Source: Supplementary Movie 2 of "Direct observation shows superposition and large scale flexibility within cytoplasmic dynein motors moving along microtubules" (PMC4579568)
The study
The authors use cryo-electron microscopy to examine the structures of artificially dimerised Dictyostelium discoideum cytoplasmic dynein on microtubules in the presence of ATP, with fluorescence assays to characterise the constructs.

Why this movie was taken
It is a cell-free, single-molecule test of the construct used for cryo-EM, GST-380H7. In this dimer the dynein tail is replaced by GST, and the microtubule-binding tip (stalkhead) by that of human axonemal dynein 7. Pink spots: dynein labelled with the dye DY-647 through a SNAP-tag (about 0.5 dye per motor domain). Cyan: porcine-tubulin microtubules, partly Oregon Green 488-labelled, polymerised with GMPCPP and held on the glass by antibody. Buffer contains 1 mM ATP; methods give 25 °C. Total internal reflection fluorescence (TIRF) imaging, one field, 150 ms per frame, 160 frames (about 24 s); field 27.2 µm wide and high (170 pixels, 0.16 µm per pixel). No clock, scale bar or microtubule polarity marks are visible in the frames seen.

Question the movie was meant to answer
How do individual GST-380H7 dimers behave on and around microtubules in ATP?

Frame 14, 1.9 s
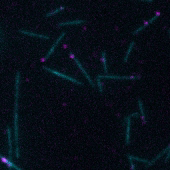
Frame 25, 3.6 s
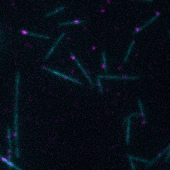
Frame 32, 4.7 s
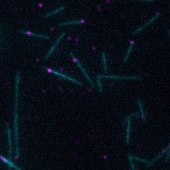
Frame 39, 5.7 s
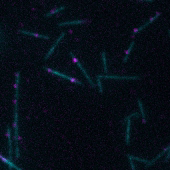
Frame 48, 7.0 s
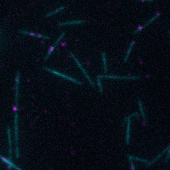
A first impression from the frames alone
Dimers bind, and once appear to advance, along an undetected continuation of the central diagonal microtubule. The notes read these off-filament spots as motors stuck to glass. Seen in frames: many of the compact ones lie close to one straight line, within about 0.2 µm by eye on the contact sheets. That line continues the visible central diagonal at almost the same angle. Examples are at 1.9, 7.0, 8.0, 9.5, 12.9, 19.1, 19.2, 19.7 and 23.1 s. At 20.4 s all three bright spots are collinear with it. From 19.1 to 20.4 s the spot positions advance in order by about 1 µm along this line (about 0.8 µm/s) toward the visible diagonal, the direction motors take on that filament. Inference: a lattice is present that the tubulin image does not show. It could be an unlabelled or poorly labelled segment or annealed partner, or a filament that arrived after the single repeated microtubule still was taken. A segment lifted out of the evanescent field is less likely, because the motors on it are bright. If so, some 'end' binding on the central diagonal is really mid-lattice, and some apparent landings at its upper end could be motors walking in from the dark part.

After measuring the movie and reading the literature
A microtubule moved after its picture was taken
Motor spots that seem to run on bare glass are really on one microtubule (1 of 14 checked) that lies about 5 micrometres from where the movie's single, repeated tubulin picture shows it, most likely because it shifted lengthwise between the two recordings.

No tubulin image exists from during the dynein recording, so the explanation below rests on where motors bind, for one filament of 14.

The first reader noticed that dynein spots on apparently bare glass lie on a line continuing the central diagonal microtubule. That is correct. A projection of the dynein channel shows the line. The dark strip has 38 spots filling every 2-pixel bin; 0 of 4,000 random bare-glass strips match both, and the spots are 24 separate events. All nine listed times have a spot on the line, and one spot advances about 1 um toward the visible filament in frames 128-138. Motors are therefore on a lattice that the tubulin image does not show there.

A dark continuation does not fit. Motors bind the upper 12 pixels of the visible filament (58 spots) but leave the lower 28 almost empty: 1 spot, and no events near the axis where about 15-29 are expected. A continuation would leave the visible part as attractive as before. Instead motors mark one continuous range of about 40 pixels, matching the visible length of 38-40, shifted up-left by about 30 pixels or 4.8 um. The same lag test puts 13 of 13 other filaments within 4 pixels of their outlines and this one at -32. The tubulin layer is a repeated still.

The simplest reading is that the whole microtubule shifted lengthwise between the tubulin still and the dynein recording. Five of five linked runs go down-right and two stop 9.5 pixels inside the visible outline. That point is then the minus end, although it looks like mid-filament; spots at the visible upper end are mid-lattice, as the reader suspected.

Against an exact slide, the line is tilted 1.5 degrees and about 0.65 pixel off axis. A different filament landing in line is not strictly excluded. Why it moved is untested. If the still came first, the shift was plus end leading, as glass-bound dynein would push it, taking about 25 s at the published 0.19 um/s. Flow or diffusion would also do, and no other filament moved.

The source Methods do not say when the tubulin image was taken, and the figure of this assay shows no filament image. Supplementary Movie 1 has short motor streaks without tubulin signal, but a shifted filament cannot be tested there. A GST-dimerised dynein moving microtubules is already published. This is a caution about one composite movie, not a new dynein behaviour.

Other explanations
(a) Unlabelled or annealed dark continuation (first reader's main choice): 3%. Explains the dark track, but predicts motors along the whole visible filament; 0 events are seen on its lower part where about 15-29 are expected. Equal lengths and the run stops at s = 9.5 would be coincidences.
(b) Visible filament left and a different one landed in line: 3%. This is close to the reader's 'arrived after the still' option and explains the empty part, but needs angle (1.5 degrees), line (<1 px) and length (about 2 px) to match by chance.
(c) Lower part lifted or blocked, plus a separate dark segment: 1%. Needs two independent faults.
(d) Chance landings or motors stuck to glass: <0.1%. 0 of 4,000 random strips match; 24 separate events fill the dark part.
(e) Drift or channel misregistration: excluded. 13 of 13 other filaments fit one small offset sideways and a lag of 4 px or less lengthwise.

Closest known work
Nearest opened: PMC3762337 (passages read). Tail-less GST-dimerised yeast dynein slides microtubules along immobilised ones. Same: minimal GST dimer moving a filament. Differs: deliberate sliding of anti-parallel pairs, seen directly.
PMC6978368 (opened): a GST dimer of the same design (Dictyostelium motor, human dynein 7 tip) stepping on microtubules fixed with glutaraldehyde rather than antibody; the passages read say nothing about displacement.
PMC4569553 (opened): gliding on dynein-coated glass by title; the returned passage covered kinesin-8 only.
PMC4579568 (source): does not report it.
Three searches found no description of this pitfall. What is left as new is only a caution about this one composite movie.

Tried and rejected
A 6-SD threshold gave 4,531 detections, mostly noise, with 15 on the lower part; at peak thresholds 15, 20 and 25 the lower part has 4, 1 and 1. No tubulin signal on the dark part. No movement within the movie: ends stay within about 1 px. Automatic end-finding was misled by crossing filaments and ends were refitted. The filament near (142,110) looked shifted (motor range 9-26 px against visible 0-23; 2 spots in its first third), but its best lag is only 1-3 px, so no shift is claimed. Speeds of the five linked runs (0.27-1.59 um/s) are all above the published mean of 0.19; three are short or joined from few spots, so no speed claim is made.

